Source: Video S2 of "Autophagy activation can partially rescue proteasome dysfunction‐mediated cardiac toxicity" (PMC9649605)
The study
The authors lower proteasome function in the fly heart, by RNAi or with proteasome inhibitor drugs, and examine heart tissue, heart activity and whole-fly health, with and without treatments meant to activate autophagy.

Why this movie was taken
It is a representative recording of heart activity in a young adult fly carrying Prosβ5 RNAi (against a proteasome subunit gene) driven by the heart driver Gal4 TinCΔ4. A separate movie shows the driver-only control. The fly was dissected to expose the beating heart and kept in oxygenated artificial hemolymph at room temperature. It is a single colour view from a digital camera on a light microscope; no fluorescent marker is described. The authors normalised beat counts to 30 s per sample and also counted beats per 5 s. Real frame interval, total duration and scale are not given, and no clock or label is visible in the frames supplied. The identification rests on the file's caption, as the file number does not follow the video number.

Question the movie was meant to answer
How often and how regularly does the heart of this fly beat?

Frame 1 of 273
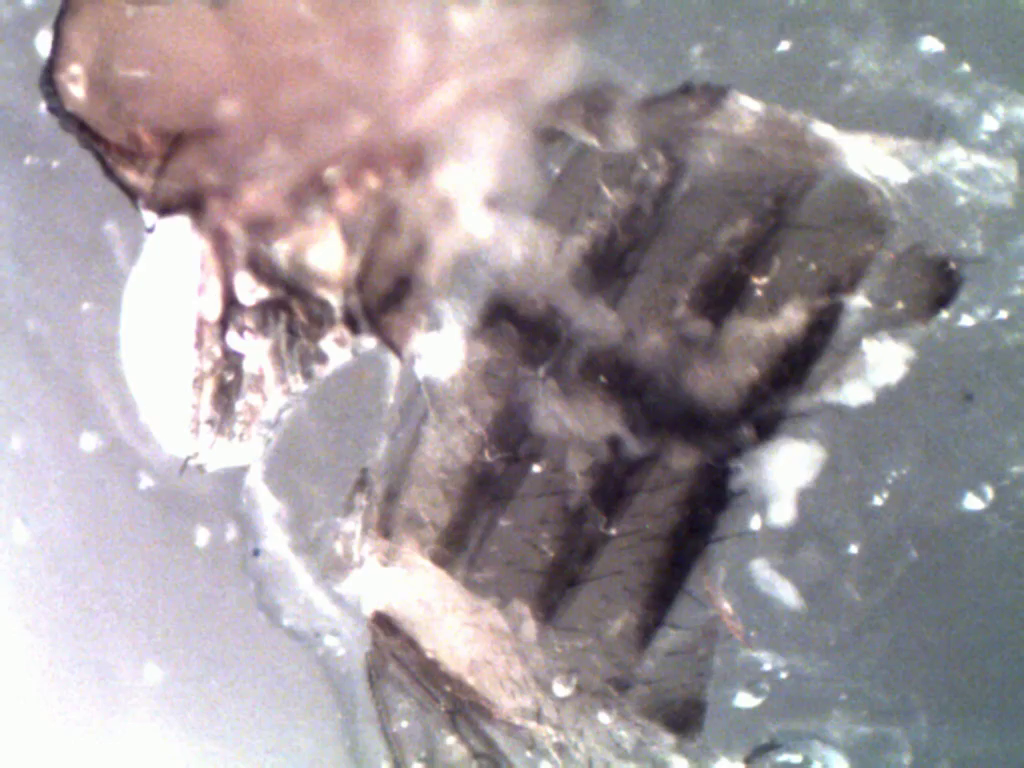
The fly heart is a muscular tube under the dorsal midline of the abdomen, built from paired cardiomyocytes and suspended by alary muscles. From other work, it is myogenic: its muscle cells generate their own rhythm through ion channels and calcium cycling, and so can keep beating after dissection in oxygenated hemolymph. Each contraction narrows the tube and drives hemolymph; in relaxation it refills through valved openings, the ostia. Constant work wears on sarcomere proteins, which the proteasome helps clear. Prosβ5 encodes a catalytic proteasome subunit, and TinCΔ4 directs its RNAi to cardiomyocytes, so any change in rhythm should start in the heart muscle itself. Knockdown strength cannot be seen here, because nothing reports it.

The abdomen has been opened and spread, with the pigmented bands of its segmental plates on either side of a midline carrying pale, soft tissue. The heart should lie along that strip, but its walls are not clearly resolved against what is probably leftover fat body and other internal tissue. Beating may therefore have to be read from movement of midline tissue. One still cannot separate contraction from relaxation, or a beating heart from an arrested one; rate and regularity need the following frames, and any effect of the RNAi needs the driver-only control.

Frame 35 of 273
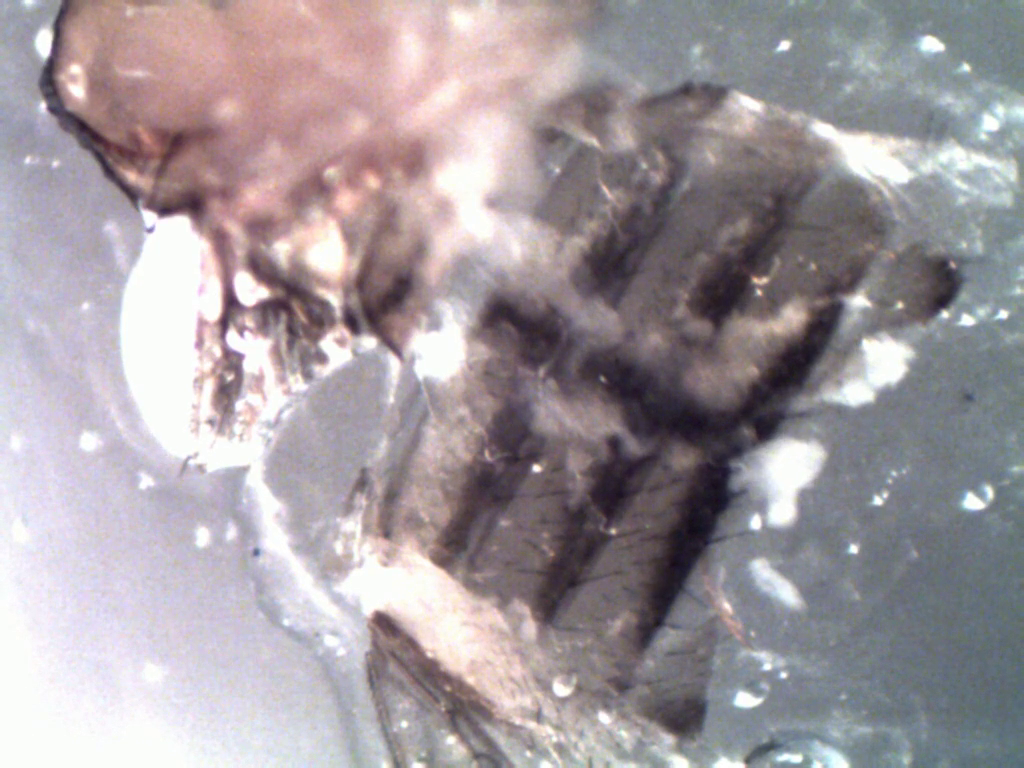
The front of the heart is at rest throughout this stretch. The soft tissue over the front of the abdominal midline, where the wide conical chamber should lie, holds the same position in every successive frame, with no brief inward pull. In other semi-intact young flies the denervated heart typically beats one to three times a second (PMC5459509), so more than thirty still frames are probably a pause in cardiomyocyte firing, although the length in seconds is unknown and beats too shallow to reach the surface remain possible.

The preparation is not inert. Loose pale tissue at the rear end of the abdomen rocks slightly back and forth, completing a cycle about every eleven frames, while the segmental plates stay fixed. Gut and reproductive organs keep their own muscle rhythms after dissection (PMC1526757 for the ovary and ducts), so this is probably visceral muscle, though slow movement of the rearmost heart cannot be excluded. It shows that contractile tissue here is alive while the front of the heart is quiet. Nothing in one fly ties that quiet to Prosβ5 RNAi.

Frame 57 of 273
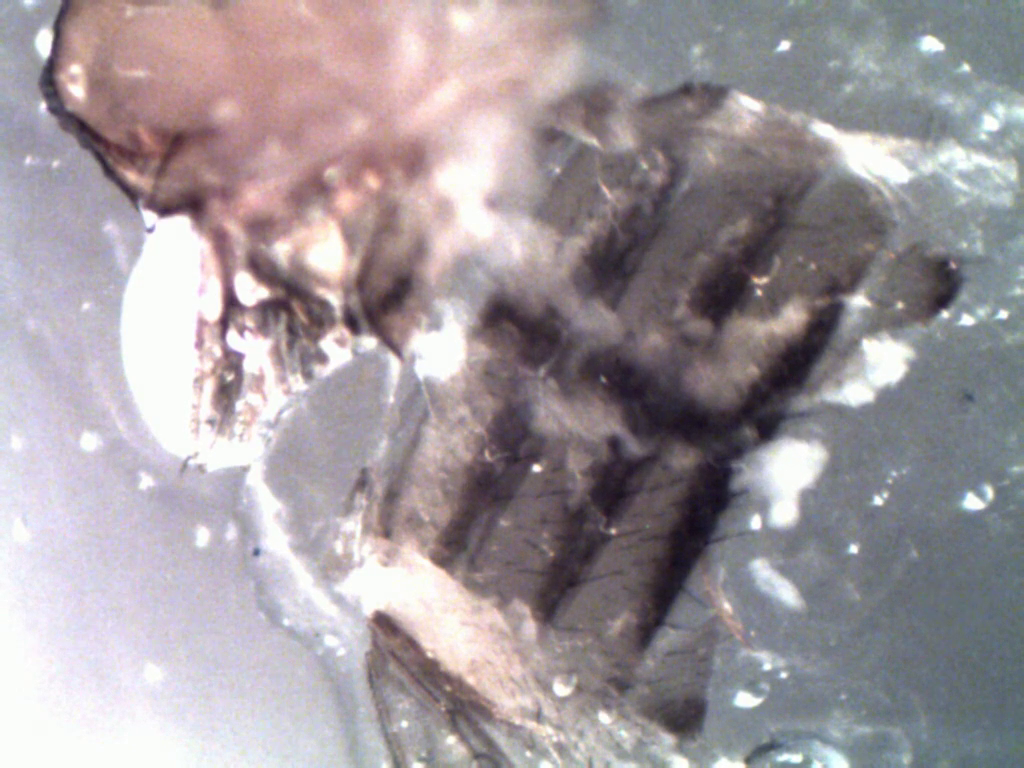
The heart starts to beat at frame 38. The soft tissue at the front of the midline, and fine streaks running along it, abruptly shift, then return within one to three frames. Neighbouring pale tissue on the flank draws in toward the midline with it, as expected if shortening cardiomyocytes pull on whatever is attached to the tube. About nine such beats fall between frames 38 and 57, mostly two to four frames apart.

The first beat is as strong as those that follow, so the muscle could contract well all along. The preceding quiet is therefore better explained by a failure to trigger beats than by loss of contractile force. Each contraction fills only one or two frames, so some are caught partway and their apparent strengths and spacings are rough. The segmental plates do not move, which excludes a jolt of the whole carcass, and the tissue at the rear end keeps its slower rocking, out of step with the heart. Whether Prosβ5 loss delays or interrupts triggering needs the driver-only control.

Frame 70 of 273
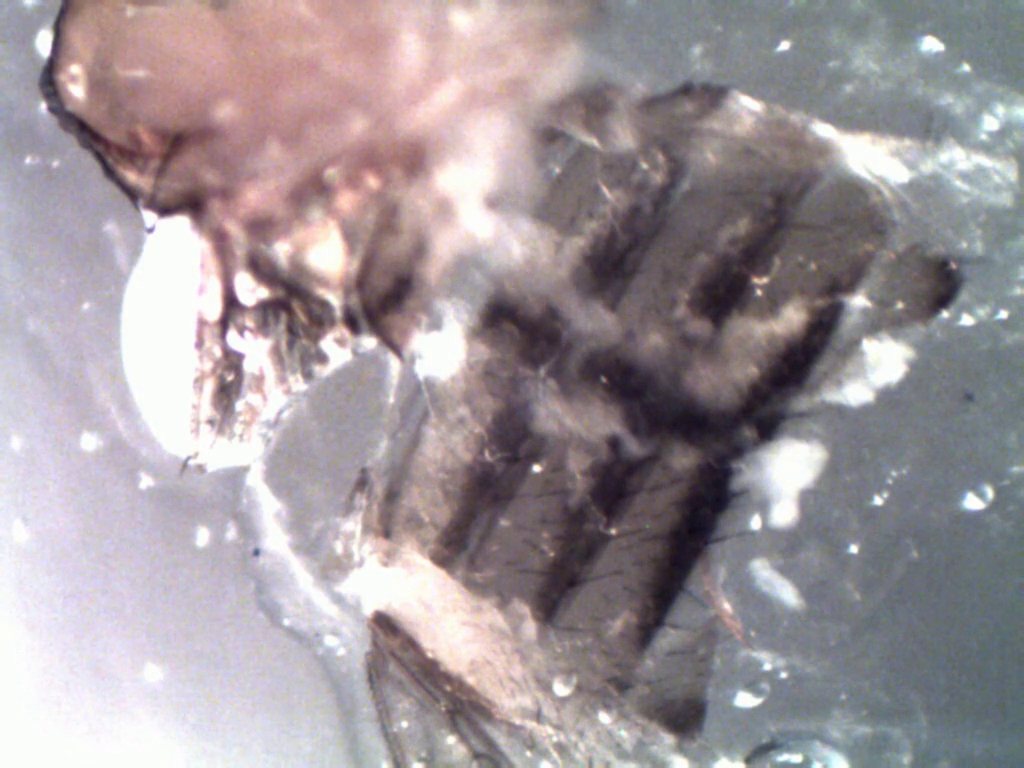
The heart keeps beating, but its spacing is already uneven. The front midline tissue jerks and recovers at frames 59, 61, 63, 68 and 70: runs two frames apart, separated by one gap of five frames. Such a gap could be a skipped beat, a longer relaxed interval, or a short contraction that fell between two exposures, since most contractions occupy a single frame. The spacing is therefore irregular as recorded, but not proof of arrhythmia.

The strong pulls of the front midline do not visibly displace the segmental plates, as expected for a thin tube slung beneath stiff cuticle. The rear half of the midline shows no matching beat, probably because the tube is narrower or hidden there. The pale tissue at the rear end continues its slower rocking. Nothing here separates an effect of Prosβ5 loss on pacemaking from ordinary variation after dissection.

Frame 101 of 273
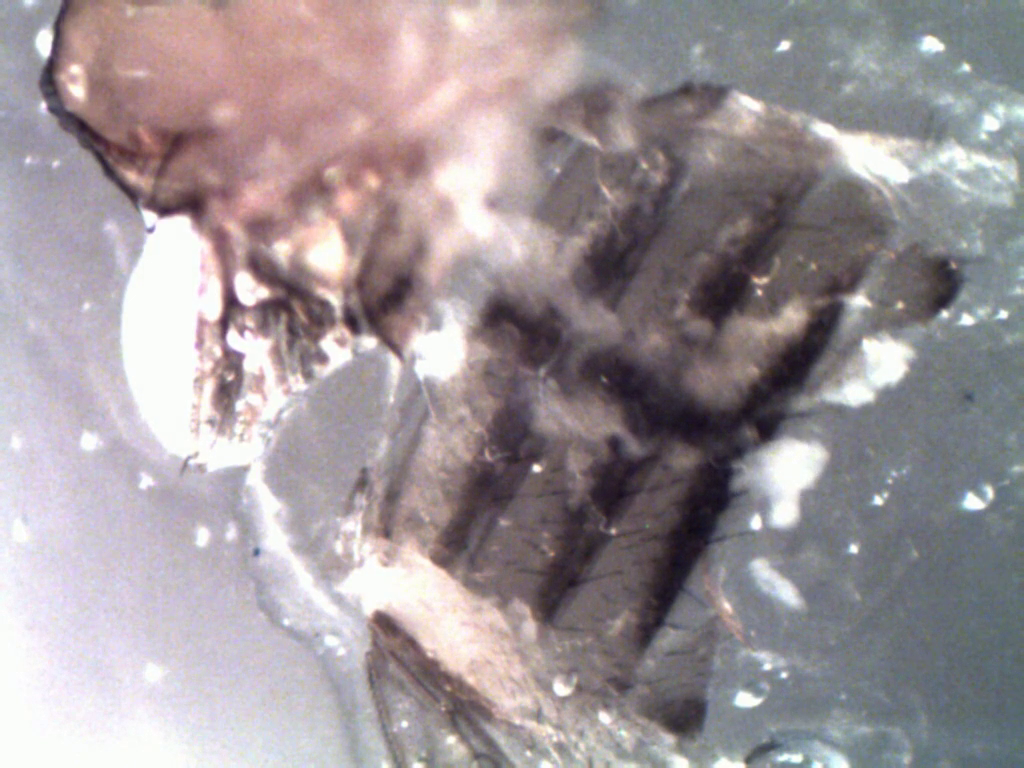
The heart beats steadily through this stretch, with about thirteen contractions between frames 71 and 101, two or three frames apart. Each is a quick pull on the front midline tissue followed by return to the same resting position, so the cardiomyocytes relax fully between beats as far as the covering tissue shows. No gap as long as the five-frame one just before recurs.

That fairly even run suggests the pacemaking and calcium cycling of the muscle can sustain a rhythm despite Prosβ5 RNAi. With beats only two or three frames apart, the recording cannot distinguish a perfectly even rhythm from a moderately uneven one, because the sampling itself makes intervals alternate between two and three. The slower rocking of the rear pale tissue continues beside it without keeping time with the heart, which supports separate sources for the two movements.

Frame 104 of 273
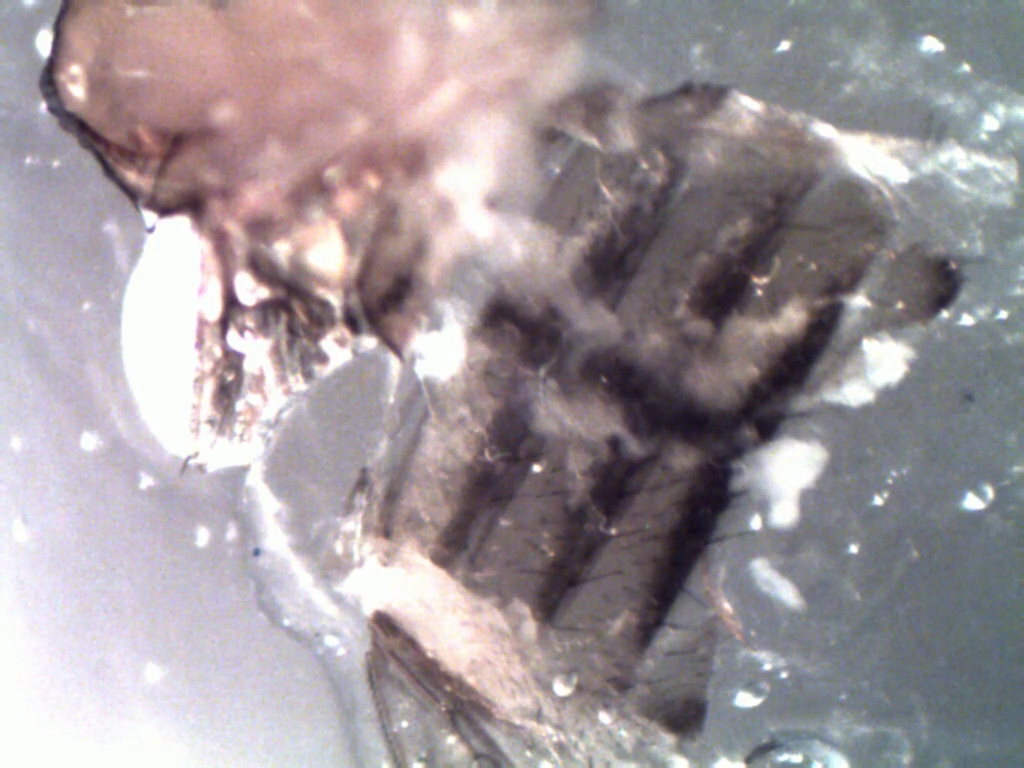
The heart completes one relaxed interval between two beats in these four successive frames. The front midline tissue is pulled inward in frame 101, lies back at rest in 102 and 103, and is pulled again in 104. The fine streaks along the midline make the change easiest to see, while the plates on either side hold still.

One contraction therefore lasts about a frame and the cycle about three, so the muscle spends more of the cycle relaxed than contracted. That fits other semi-intact young hearts, where contraction lasts about 0.2 to 0.28 seconds and relaxation 0.5 to 0.8 seconds, relaxation being the more variable (PMC5459509). The tube wall itself is not resolved, so the amount of narrowing cannot be measured, and one cycle says nothing about an effect of Prosβ5 RNAi.

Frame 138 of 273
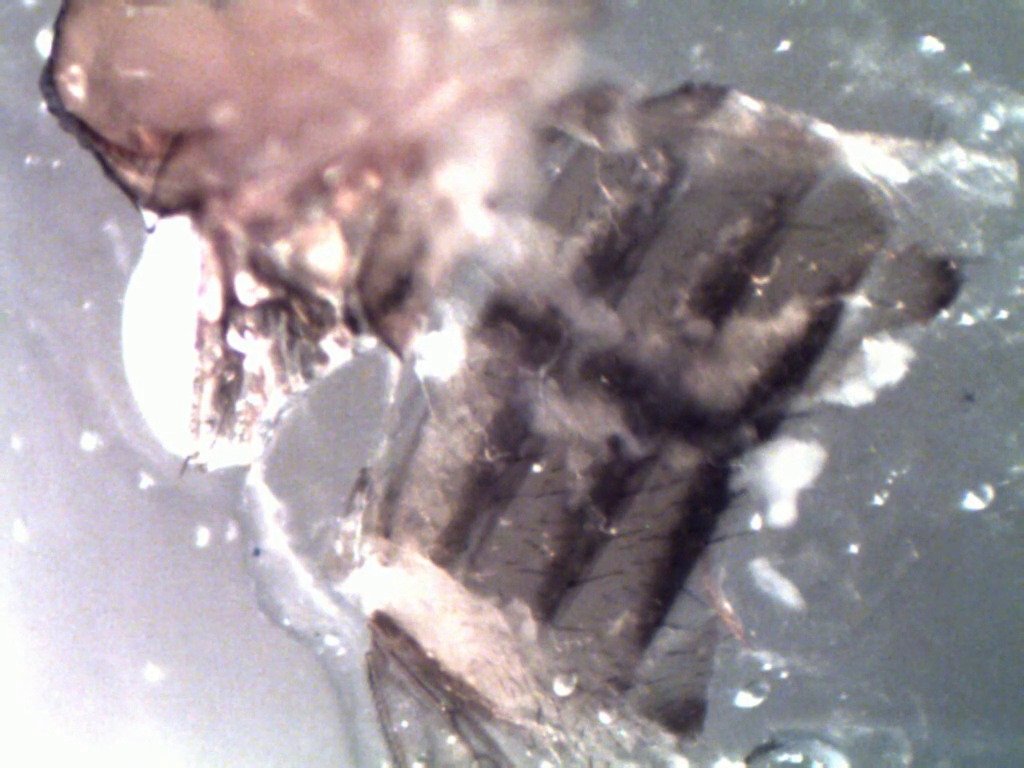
The heart now beats at its most regular. About ten contractions fall between frames 105 and 138, nearly all three frames apart and of similar strength, and the front midline tissue returns to rest after each. The spacing is slightly longer than in the earlier beating, when two-frame intervals were common, so the heart has slowed a little.

A regular run shows that the pacemaking machinery of these cardiomyocytes still works and that their contractile proteins shorten reliably beat after beat. If Prosβ5 loss matters for this heart, it has not abolished either. Most of the change is probably in the relaxed interval, which varies more than contraction time in other fly hearts (PMC5459509), but a one-frame contraction is too coarsely sampled to test that. With the body cavity open to the bath, flow cannot be used to judge output. The rear pale tissue goes on rocking at its slower pace.

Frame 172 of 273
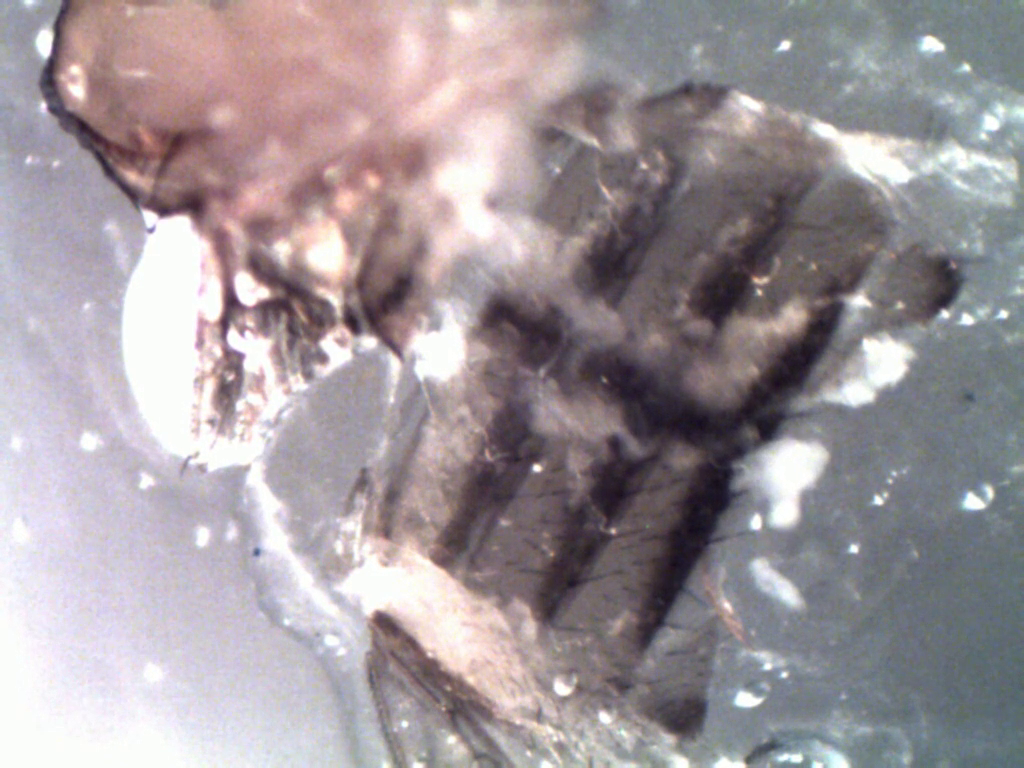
The heart slows and then stops. Contractions at frames 139, 143 and 148 are spaced four and five frames apart, longer than the usual three, and after 148 the front midline tissue stays at rest in every frame to 172. The last beats are as strong as earlier ones, so the heart does not fade by weakening: it fails to start the next beat.

That pattern points to the triggering of beats, through the membrane currents or calcium cycling that set the pace, rather than to exhausted sarcomeres. It could also be an ordinary pause, perhaps linked to a change in beating direction or to nerve input if any nerves survived the dissection. The rear pale tissue keeps rocking through the pause, so neither a frozen recording nor general failure of the preparation explains it. The resting position barely differs from that between beats, which argues against the tube locking in contraction. A cause in Prosβ5 RNAi is possible but not shown.

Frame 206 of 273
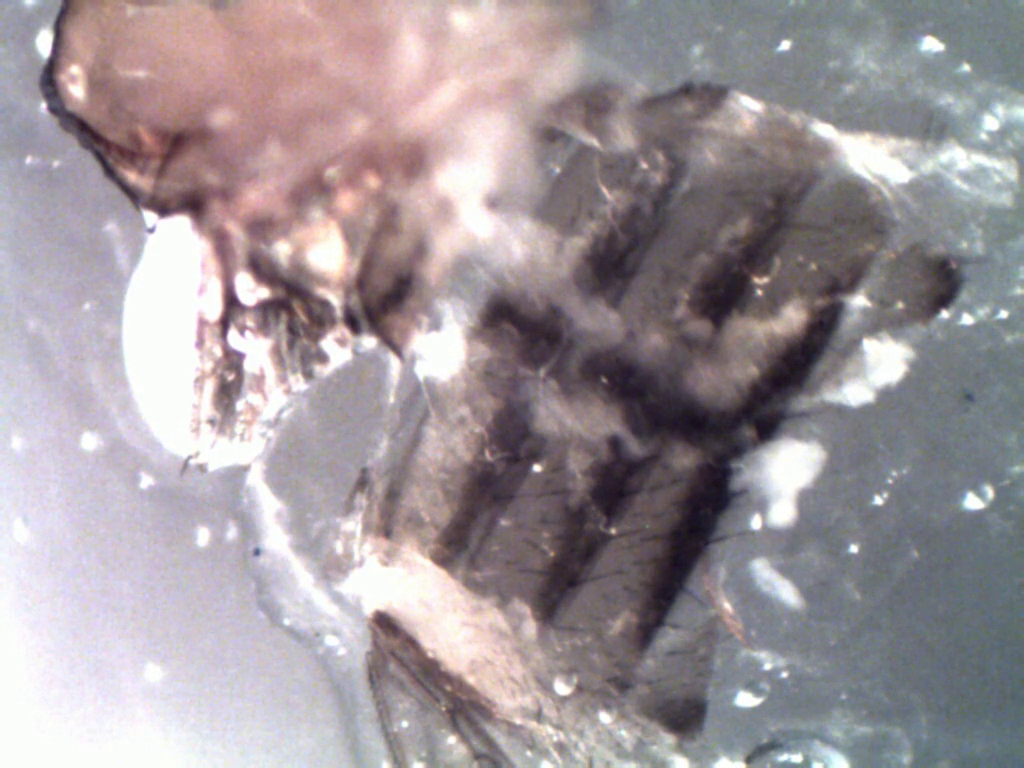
The heart remains paused. The front midline tissue, which was jerking every two to five frames before frame 148, does not move once between 173 and 206. At the earlier pace this stretch alone would have held about a dozen beats, so chance misses cannot explain it, and the covering tissue cannot either, because it let the earlier beats show clearly.

The muscle is quiet at rest, without a weak flutter of the kind that partial or fibrillating contraction might give, although very small movements would be lost. In aging flies, long gaps between beats of this general kind are scored as asystoles and become more common as calcium handling worsens (PMC4087024). A similar fault could follow from poor protein turnover, but that is a guess here. The rear pale tissue is still rocking, so its rhythm does not depend on the front of the heart beating.

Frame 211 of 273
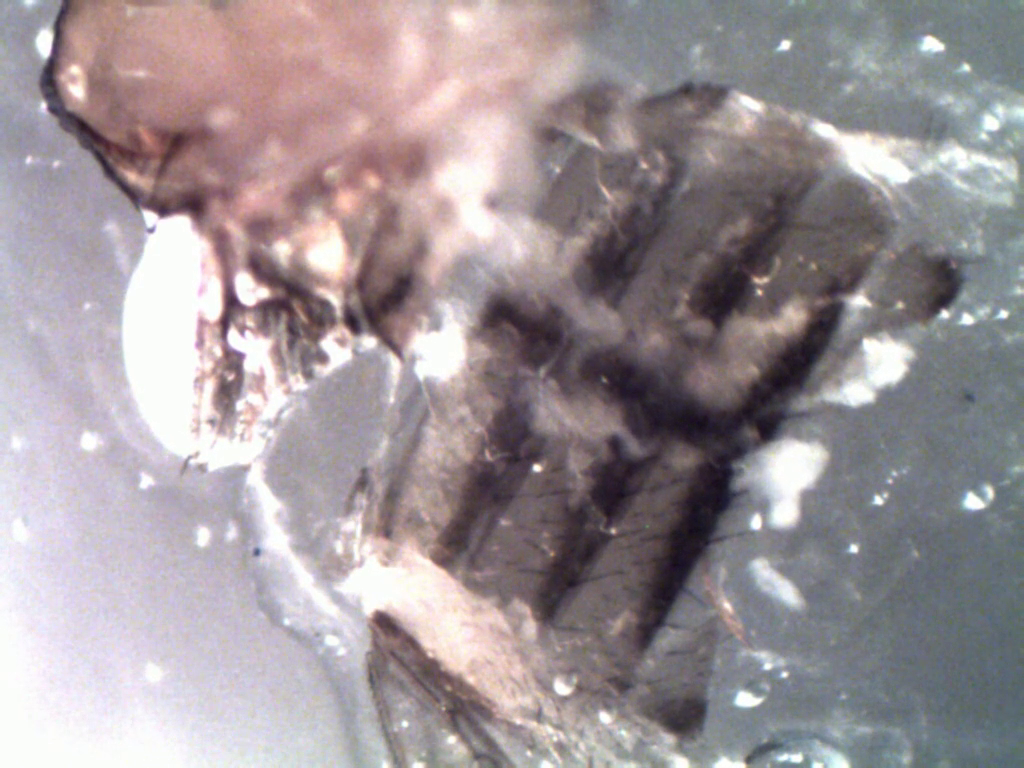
The heart is still paused in these six successive frames: the streaks and soft tissue at the front of the midline hold one position, with no pull and return. When it was beating, six frames would normally have contained two or three contractions, so this is not an ordinary relaxed interval but part of the long silence that began after frame 148.

The cardiomyocytes appear relaxed rather than clamped, because the tissue lies close to where it lay between earlier beats. In a self-paced muscle this means the membrane is not reaching threshold, or that excitation is failing to release enough calcium; the frames cannot tell these apart. The rear pale tissue still shifts on its own slower cycle. A pause is what arrhythmia after Prosβ5 knockdown could look like, but it could also be a response to dissection.

